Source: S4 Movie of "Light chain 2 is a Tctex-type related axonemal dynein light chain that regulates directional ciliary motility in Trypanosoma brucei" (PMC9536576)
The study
The authors identify TbLC2, a Tctex-type dynein light chain, in procyclic-form T. brucei, a parasite that swims with a single cilium. They lower its expression by doxycycline-induced RNAi, in wild-type cells or together with knockdown of FLAM3, a protein that keeps the cilium attached along the cell body, and study growth, ciliary beating and swimming.

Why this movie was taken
It is one of three example movies of freely swimming LC2 knockdown cells, from the analysis of swimming paths. The caption says only "LC2 knockdown"; whether FLAM3 is also knocked down is not stated. Single panel, phase contrast, no fluorescent marker; cells are in growth medium in a sealed chamber 100–150 µm deep. The caption gives a 10x objective (the methods say 5x), 45 frames per second and real-time playback. The printed clock runs from 0.000 to 9.812 s. Scale bar 10 µm. The other objects in the field are not identified.

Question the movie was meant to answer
How does an LC2 knockdown cell move over about 10 s, and what path does it take?

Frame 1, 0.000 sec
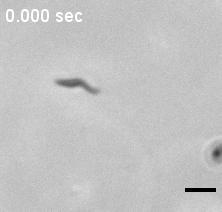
The system is a single procyclic *T. brucei* cell, whose only motor is one cilium. In this parasite the cilium emerges near the posterior end and runs forward attached along the body, with FLAM3 contributing to that attachment. Axonemal dyneins slide the doublet microtubules to bend the cilium, and attachment passes those bends to the elastic, microtubule-supported body. In normal cells, waves travelling from tip to base at about 15–20 Hz pull the cell forward, ciliary tip first, while slower base-to-tip waves go with tumbling or slow backward swimming (PMC6737910). At this scale, viscosity stops the cell almost at once when beating stops, so net travel needs sustained, coordinated waves.

Tctex-type light chains help form the base of dynein complexes; in ciliates and green algae they support outer-arm assembly or function. Knockdown therefore asks whether a cell short of TbLC2 can still turn bending into progress.

Here the cell is bent, with a thick, nearly straight half and a thinner half angled away that curves again at its end, about 15 µm from end to end. The thin end is probably the anterior, but the cilium is not resolved. The curvature fits a body deformed by its cilium, yet one frame cannot separate active beating from fixed shape, or show wave direction or swimming.

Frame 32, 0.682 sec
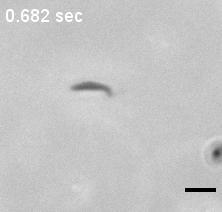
The knockdown cell is beating from ciliary tip to base and swims with the tip leading: its body centre moves about 5 µm in 0.68 s, roughly 7 µm/s. A curve appears in the fine filament ahead of the body, enters the thin anterior and then bends the thick rear, while the opposite curve forms behind it at the tip. Each bend takes about 0.2 s to cross the cell, about 90 µm/s. The body therefore alternates between an arch and a V about six times a second, and the earlier bent shape was one phase of this beat.

Reduced TbLC2 has thus left enough dynein activity for coordinated waves, and bending force is still passed to the stiff posterior body. The filament that starts each bend is the ciliary tip, so the thin end is anterior.

Six beats a second is below the 15–20 Hz reported for normal tip-to-base beating (PMC6737910), but one cell without a control cannot tie this to TbLC2. The body looks pale-centred just as each V opens, probably because it bends out of the focal plane.

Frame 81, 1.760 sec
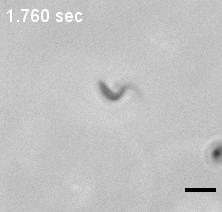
The knockdown cell keeps swimming cilium-first on a nearly straight course. Its body centre advances about 7 µm in 1.08 s, roughly 6.5 µm/s, so coordination has lasted long enough to give sustained progress rather than thrashing in place.

Tip-to-base waves drive this throughout. Arches and V shapes replace each other at about 6.3 Hz, each one traceable from the filament into the rear, so the cell gains only about 1 µm per beat. The axoneme carries opposite bends at once, as expected when dynein activity alternates between doublets and moves along the cilium. Every second or third arch is much shallower than the others, perhaps because the cell rolls as it swims and shows the bends from another side.

At the end the rear folds into a deep U while the filament ahead curves the other way. The fold draws the posterior end forward, so part of the rear's last jump is shortening, not travel. No separated ciliary loop is resolved, but this cannot settle FLAM3 status.

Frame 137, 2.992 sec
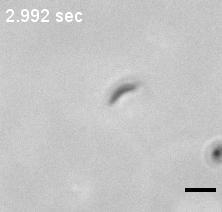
The knockdown cell stops passing waves into its rear, loses most of its forward progress and turns. Its body centre moves about 3 µm in 1.23 s, roughly 2.5 µm/s. The deep U in the thick posterior hardly changes for about 0.3 s, then relaxes to a shallow curve that lasts until about 2.5 s, while the thin anterior keeps flexing, extending roughly every 0.12 s. The body then straightens and arches the opposite way over about 0.4 s, and the posterior end swings sideways past the anterior, rotating the axis by about 40°.

A rear locked in a curve beneath a beating distal cilium is what tumbling procyclic cells normally show; there the distal waves usually run toward the tip, and the bent body steers the cell round (PMC6737910). The wave direction cannot be followed in the anterior here, so reversal is only a possibility. The slow passage from U to straight to arch could be the locked curve seen from different sides as the cell rolls. Normal cells tumble too, so this cannot be assigned to TbLC2 loss.

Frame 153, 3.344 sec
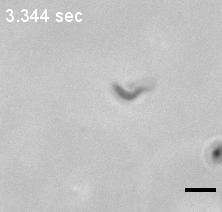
The knockdown cell is still beating, and it now tips through the third dimension: its arch inverts, with the posterior end swinging about 6 µm sideways and the body centre advancing only about 2 µm. The anterior part flexes first, hooking down and then back within about 0.1 s, so bending is active. The posterior then shrinks to a bright spot, as expected if it points nearly along the viewing axis, before lengthening again and settling into a V that opens the opposite way.

This sequence favours the rolling proposed earlier: a bent body turning about its long axis would pass through such a foreshortened stage. Roughly half a turn in 0.3 s is plausible, since swimming trypanosomes normally rotate, but combined bending and tilting remains possible. The cell may therefore retain torque-generating, three-dimensional beating despite reduced TbLC2.

A faint line beside the body, and a pale loop near the anterior in the final V, may be cilium lying out of focus or optical fringes; neither shows detachment or settles FLAM3 status.

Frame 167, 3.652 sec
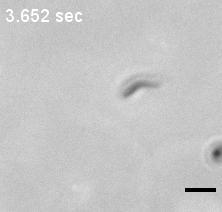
The knockdown cell resumes forward travel while bending hard: its body centre moves about 3 µm toward the ciliary end in 0.31 s, at least its early pace, though over so short a span shape change inflates the estimate. The V opens and flattens, and the anterior end hooks down at 3.454 s while the posterior is still nearly straight; within 0.04 s the rear has joined the arch. The anterior flicks up, hooks down again at 3.564 s and the arch returns, then once more at 3.652 s.

Flexing at the anterior just ahead of the thicker rear supports tip-to-base bends. Successive arches come about 0.09 s apart, near 11 Hz, faster than the roughly 6 Hz of the first swimming leg, although only three are seen.

A faint line beside the body stays on the same side as the curvature inverts, becoming clearer and bowing out before converging near the anterior. If it is a real structure, this inversion is mostly active bending, not the half-roll suggested for the preceding one. Its persistence and changing shape suggest cilium held away from the body, but an out-of-focus body edge or phase fringe could look similar, so neither detachment nor FLAM3 status is established.

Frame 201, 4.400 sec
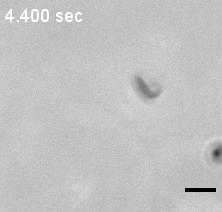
The knockdown cell is now reorienting rather than advancing: its body centre moves about 3 µm in 0.75 s, mostly at the start, and its anterior stays nearly in place. The posterior swings about 7 µm, turning the rear half by roughly 90°, so the brief resumption of forward travel did not last. The body folds from an arch into a deep V within 0.1 s, almost straightens, then returns to a V by 3.87 s and largely keeps that curvature to the end.

Meanwhile the anterior repeatedly curls until it looks like a small ring, at about 4.0 and again at 4.34 s, opening between. This is slow, about 3 per second, and fits an anterior sweeping through the viewing axis. Normal tumbling cells also hold the rear in a curve while the distal cilium beats slowly (PMC6737910), so biased bending of this kind would turn the cell instead of pulling it forward. Wave direction is not resolved here because the anterior leaves the focal plane.

The faint line stays on the same side through the inversion, lying across the concavity. This strengthens the case for active bending without a half-roll and fits a ciliary segment held off the body, but detachment remains unproven.

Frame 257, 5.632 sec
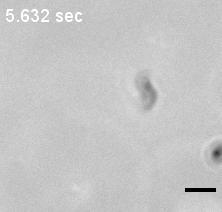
The knockdown cell turns on the spot: its body centre ends only about 1 µm from where it began after 1.23 s, yet its anterior now points roughly at right angles to the original course. The hook opens, the V returns at 4.55–4.73 s and barely changes for about 0.15 s, and the anterior again shrinks to a ring. The body then straightens and arches the opposite way, the thin anterior lengthens, and from 5.28 s the rear stays in a strong arch before becoming compact and pale-centred.

Reduced TbLC2 has not stopped dynein-driven bending. From 5.3 s the anterior extends and draws in about every 0.09 s while the rear keeps its curve, so distal beating is not being turned into thrust. A body bent in this way would steer the cell round, as in normal tumbling (PMC6737910). The anterior is too blurred and tilted to show which way its waves run.

A faint band remains on the same flank as the curvature inverts, again favouring active bending over a half-roll. The final compact form instead suggests coiling or tilting out of focus, leaving ciliary detachment unresolved.

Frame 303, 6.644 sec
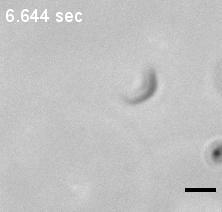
The knockdown cell keeps beating but stays almost in place, its body centre ending about 1 µm from where it began after 1.01 s. The compact form reopens within 0.18 s to about 17 µm long, so it was a passing fold or tilt. The thick posterior then stays nearly straight and swings only slightly, always bent toward the same flank where it meets the anterior. By the end, curvature has spread into a smooth arch along the whole body.

The active part is the thin anterior, which extends and curls irregularly every 0.1–0.3 s. Opposite bends do form in it, at 5.83–5.94 and 6.38–6.45 s, but they stay in the filament and do not reach the rear. Between 6.36 and 6.49 s the main bend shifts about 3–4 µm toward the tip as the curve ahead of it runs off the end. This is the opposite of the first swimming leg and the first sign of base-to-tip waves, though tilting could imitate it. Normal tumbling cells likewise start waves mid-cilium and send them to the tip while the rear stays still (PMC6737910). The faint band persists in the concavity, leaving ciliary detachment unresolved.

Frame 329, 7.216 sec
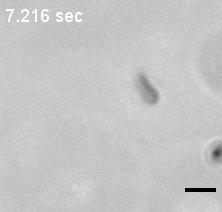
The knockdown cell is still beating almost in place, and the movement is now mostly in its thin anterior. The body centre shifts less than 1 µm in 0.57 s. The anterior opens out and stays extended until about 6.95 s, hooks until 7.08 s, briefly extends again and then folds away. When extended its tip briefly bends the opposite way, most clearly at 6.73–6.78 s, but the thick rear does not follow. These movements are slow and irregular; no beat of the kind that drove the first swimming leg reaches the body, and the direction of the small tip bends cannot be read.

The smooth arch meanwhile sharpens into a corner between a straight posterior and a faint, thinning anterior. The posterior end swings about 3 µm toward the concave side, turning the rear by 25–30°, as one-sided bending could do. Finally the anterior disappears, leaving a blunt club about 11 µm long. The cell has probably folded its anterior against the body or tilted it out of focus. The faint band merges with the body, so detachment remains unproven.

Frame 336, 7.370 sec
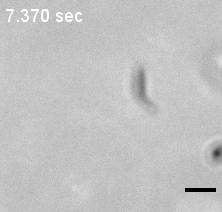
The knockdown cell unfolds its anterior without gaining ground. Over 0.15 s the blunt club lengthens from about 11 to 17 µm, and a thin, pale anterior emerges from its broad end, so the shortening was a passing fold or tilt. Broadening followed by thinning at that end fits an anterior folded over the body, though one pointing along the viewing axis would look similar. The posterior end backs off about 2 µm and the rear turns roughly 25°, while the body centre shifts only 1 to 2 µm.

The opening is smooth and one-way, ending in a bend of about 45° with a nearly straight rear. No rapid back-and-forth flexing of the body is visible here, unlike the roughly 15–20 Hz tip-to-base beating typical of normal cells. Slow base-to-tip bending, passive recoil or tilting could explain this; wave direction remains unresolved. The pale band now lies along the convex flank, so either the bend has reversed or the cell has rolled.

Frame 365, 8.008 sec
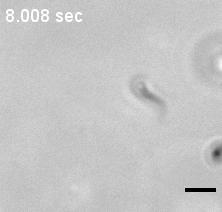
The knockdown cell begins passing bends into its thick rear again and regains a little ground: its body centre moves almost 3 µm toward the ciliary end in 0.64 s, about 4–5 µm/s.

For the first 0.15 s the rear stays straight while the anterior flexes weakly, then at 7.546–7.568 s the anterior sharpens into a hook. At 7.590 s an opposite curve appears at its tip, and by 7.634 s the bend has moved into the rear, which becomes a deep C. This unbroken sequence shows a tip-to-base bend with an opposite one forming behind it, and argues against bends always fading before the rear.

The rear then holds its C for about 0.25 s while the tip goes on flexing in small strokes, so the posterior is locked for a while and the distal cilium is not. From about 7.9 s the anterior curls more strongly and the posterior becomes a pale ring, probably tilting along the viewing axis. The pale band stays on the convex flank, leaving attachment unresolved.

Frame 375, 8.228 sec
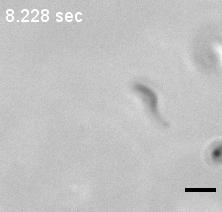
The knockdown cell is beating rapidly again, and these bends travel from ciliary tip to base. The tip first curls in ahead of a shallow body at 8.162 s. By 8.184 s the body has deepened into an arch, and at 8.228 s the bend sits farther back in the thick body, with an opposite curve in the thin anterior. The preceding beat ran through the same stages, from a shallow body at 8.074 s to an S at 8.140 s, so a beat takes about 0.09 s, or 11 Hz. That is below the usual 15–20 Hz (PMC6737910), though two beats are a small sample.

Dynein can therefore again run a coordinated wave into the rear despite reduced TbLC2. The body centre advances about 1 to 1.5 µm, roughly 6 µm/s, so the stall is over. The posterior ring resolves within 0.04 s, as expected for a brief tilt or fold. The pale band stays on the convex flank of the rear, so attachment remains unresolved.

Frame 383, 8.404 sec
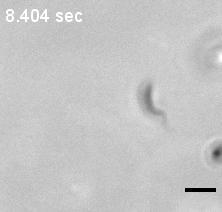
The knockdown cell is reversing its curvature with a bend that starts at the ciliary tip and moves toward the base. The thick body first straightens with the thin anterior faint, then at 8.338 s the anterior hooks to the new side while the rear is still nearly straight. By 8.404 s the rear has joined the new arch and an opposite curve has formed at the tip. This continues the tip-to-base waves seen just before, and shows again that bends can reach the stiffer rear.

The reversal takes about 0.18 s, longer than half of the preceding 0.09 s beats. Either this half-beat is slow, or a roll or a shift in average curvature is added to the beat. The body centre advances about 1.2 µm, roughly 6–7 µm/s, while the tip extends and the posterior swings about 5 µm sideways, so the cell is travelling as well as rocking.

The faint band now follows the opposite, newly convex flank. The cell may have rolled while bending, or the band may be an optical fringe; attachment remains unresolved.

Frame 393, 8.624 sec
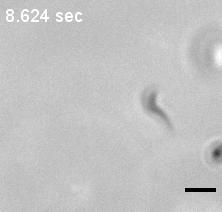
The knockdown cell sustains tip-to-base beating and makes good headway. At 8.470 s its anterior hooks sharply while the rear is only gently curved; by 8.514 s the bend lies about 3–4 µm farther back in the thick body, with an opposite curve at the tip. That S shape nearly repeats the one at 8.404 s, giving a beat of about 0.11 s, or 9 Hz.

The rear stays curved toward the same side, while the tip's opposite bends do not visibly invert it, as if the wave rode on a standing curvature or were seen from a tilted side. This does not stop propulsion: the body centre moves about 2.3 µm forward in 0.22 s, roughly 10 µm/s, and between the two matching S shapes it still gains about 0.8 µm, so most of the advance is travel rather than shortening. The faint band stays on the convex flank, leaving attachment unresolved.

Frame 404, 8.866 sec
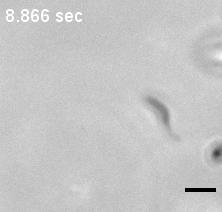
The knockdown cell keeps beating from tip to base, and its thick rear now reverses curvature. By 8.712 s the rear has straightened and the anterior hooks to the new side; by 8.756 s that bend lies in mid-body, with an opposite curve at the tip. The sequence repeats at 8.822 and 8.866 s, so two phases recur after 0.11 s, again 9 Hz, with the bend advancing smoothly in the frames between. The rear can therefore still bend both ways.

The body centre moves about 2.3 µm tip-first in 0.24 s, close to 10 µm/s, while the posterior swings and the rear turns roughly 45°. Between the matching arches it gains about 1.1 µm, much as it gained per beat on the first leg, so the extra speed comes mainly from more beats per second. Bends biased to one side, with an occasional roll switching that side, could explain the inversion: the faint band changes flank as curvature inverts. An optical fringe could do likewise, so attachment remains unresolved.

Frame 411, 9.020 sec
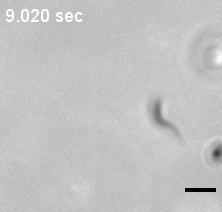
The knockdown cell is beating from tip to base, swinging its rear widely while it keeps moving. Its thick body first straightens, and by 8.932 s the anterior hooks toward the old side, as it did at 8.822 s. That again gives about 0.11 s, or 9 Hz.

The next bend should then have repeated the old arch. Instead, by 8.976 s the rear has turned about 45° and the anterior hooks to the opposite side. This new bend moves 3–4 µm toward the posterior in 0.044 s, reaching mid-body as an opposite curve forms at the tip. Dynein can thus propagate large bends to either side. The body centre shifts about 1.7 µm in 0.15 s, so forward travel continues at roughly the same pace.

A roll or a switch in beat bias could explain the abrupt inversion: the body passes through a straight form at 8.954 s, which fits either. Faint shading again moves to the new convex flank, which fits rolling or an optical fringe, so attachment remains unresolved.

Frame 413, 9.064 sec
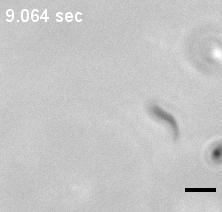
The knockdown cell is carrying the next, opposite bend in from its ciliary tip. The tip curve that appeared at 9.020 s deepens by 9.042 s and then sits nearer the body, while the old mid-body bend shifts back and flattens. By 9.064 s the thick rear is nearly straight and the anterior hooks to the new side. Consecutive frames at 45 per second leave tip-to-base propagation well supported. Dynein activity has therefore switched the bending side along the axoneme without an obvious roll.

Hooks to this same side at 8.932 and 9.064 s are about 0.13 s apart, or 8 Hz, so the beat is slightly slower or less even than the 9 Hz seen just before. The posterior swings about 4 µm and the rear turns roughly 50°, while the body centre moves a little over 1 µm, partly because the shape changes so much. The swing is half of a beat and would be undone if the next bend is equal. The faint shading stays around the posterior and does not resolve attachment.

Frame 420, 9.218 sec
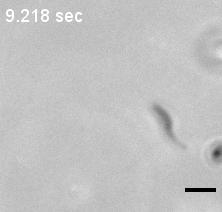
The knockdown cell is now beating rhythmically from tip to base, with little net turning. The hook at its anterior moves into mid-body by 9.086 s and reaches the rear by 9.108 s, with an opposite curve at the tip. The body then straightens, a new hook forms on the same side by 9.174 s, and the S shape returns by 9.218 s. Hook, arch and S each recur after about 0.11 s, which makes 9 Hz well supported here.

The opposite bends straighten the rear but do not visibly invert it. The wave may ride on a standing curvature, or a tilted view may hide the reverse bend. The rear rocks some 30–40° and returns. Between matching shapes the cell gains about 0.9–1 µm per beat, or roughly 8–9 µm/s, faster than its early 6–7 µm/s. Reduced TbLC2 therefore leaves regular propagation and good progress possible, though whether 9 Hz reflects the knockdown needs controls.

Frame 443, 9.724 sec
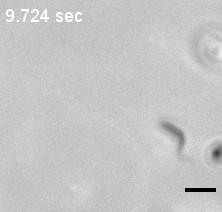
The knockdown cell keeps swimming steadily: the body centre moves about 5 µm tip-first in 0.51 s, roughly 10 µm/s, the pace it has held since about 8.5 s and the fastest of the movie. The similar arches at 9.460 and 9.724 s are about 2.2 µm apart, so this is travel rather than shape change. The rear rocks by some 40° but returns, so successive half-beats cancel each other's turning and the cell holds a fairly straight course.

Bends run from tip to base throughout; the one that hooks the anterior at 9.416 s is in mid-body at 9.460 s. Bends to the first side come about every 0.13 s, close to 7.5 Hz, but they are alternately strong and shallow, so the strong arch returns only every 0.26 s. Bends to the second side reach mid-body, most sharply at 9.548 s. Rolling could make this alternation: normal procyclic cells turn about 1.75 times a second while swimming (PMC5308837), which would show the same face every 0.28 s or so.

Reduced TbLC2 thus permits effective swimming in bouts. Whether the bouts are unusually short or slow needs controls, and ciliary attachment remains unresolved.

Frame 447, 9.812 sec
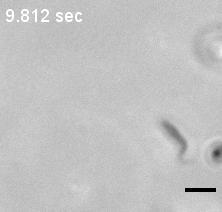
The knockdown cell ends the movie still beating regularly from tip to base. A curve forms in the thin filament ahead of the body by 9.768 s, lies at the body's anterior by 9.790 s and enters the thick part by 9.812 s, moving about 3 µm in 0.044 s. Meanwhile the old arch shifts rearward and flattens. The last shape, a straight rear with an anterior hook, nearly repeats the one at 9.702 s, so this beat takes about 0.11 s, or 9 Hz.

The opposite bend only straightens the rear, so deeper penetration on the second side is not a constant feature of this swimming bout. The rear rocks about 30° while the body centre gains under 1 µm, too little to judge pace within a single beat.

Over ten seconds, this cell with reduced TbLC2 alternates travel with turning on the spot; attachment and difference from controls remain open.

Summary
A trypanosome swims by using axonemal dyneins to bend its one cilium. Attachment passes those bends to the body, and waves running from tip to base pull the cell forward. This LC2 knockdown cell did all of this, but in bouts. It first swam cilium-first on a nearly straight course at 6–7 µm/s, with tip-to-base waves at about 6 Hz that bent the whole body. At about 1.76 s its rear locked in a curve, and it moved in slower, interrupted steps, covering about 20 µm by 3.652 s. From about 4 to 7.7 s it pivoted almost on the spot: the thick rear mostly kept one curvature while the thin anterior went on beating, and at least one bend there seemed to run toward the tip. From 7.6 s tip-to-base bends entered the rear again, settling at 8–11 Hz, and the cell left on a new course at up to 10 µm/s. Reduced TbLC2 therefore left enough dynein activity for coordinated waves and travel in this cell.

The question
The movie answers this clearly for this one cell: it swims, stalls and reorients, then swims again. The frames at 0.000, 3.652, 7.370, 8.866 and 9.812 s give the path: a first leg, a stall of almost 4 s, then a second leg of about 18–19 µm turned by roughly 55°. Net displacement is about 35 µm, or 3.6 µm/s over the movie. Projection hides any movement in depth. At 45 frames per second the waves of both swimming legs can be followed, but not most of those in the stall. Two companion movies of LC2 knockdown cells bracket this one: one cell swims straight at about 10 µm/s, the other gains only about 1 µm/s. The movie cannot show that knockdown slowed the cell or altered its path: no freely swimming control is filmed with it, knockdown level is unknown, and normal procyclic cells also swim, tumble and switch between the two (PMC5308837). FLAM3 status is unstated; the cells in the movie labelled FLAM3-LC2 knockdown that swim alone have a shorter body with a long thin filament, which this cell lacks, so LC2 knockdown alone is more likely but not proven.

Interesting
1. Travel stopped when bends ceased to pass into the rear and resumed when they did so again. A locked, curved rear with a beating distal cilium is how normal procyclic cells tumble, usually with waves reversed to base-to-tip, and loss of other outer-arm dynein subunits gives similar motion (PMC6737910). LC2 loss might change how often this happens. The locking is clear; reversal is only suggested here. Imaging at 200 frames per second or more, with uninduced controls, would show wave direction before and after each switch.

2. The beat was about 6 Hz in the first leg and 8–11 Hz in the second, with about 1 µm gained per beat in both, so speed followed beat rate. Both are below the 15–20 Hz reported for normal cells (PMC6737910). I am fairly sure of the rates, not of the cause. The same measurement on uninduced cells swimming freely would test it.

3. In the second leg strong and shallow arches alternated, and some opposite bends straightened the rear without inverting it. Rolling about the long axis or a standing curvature could do this. Curvature tracing in three dimensions would separate them.

4. A faint band lay beside the body and changed flank at some inversions. It could be cilium held off the body, or an optical fringe. Confidence is low. A fluorescent axoneme or paraflagellar rod marker, with and without FLAM3 knockdown, would decide.

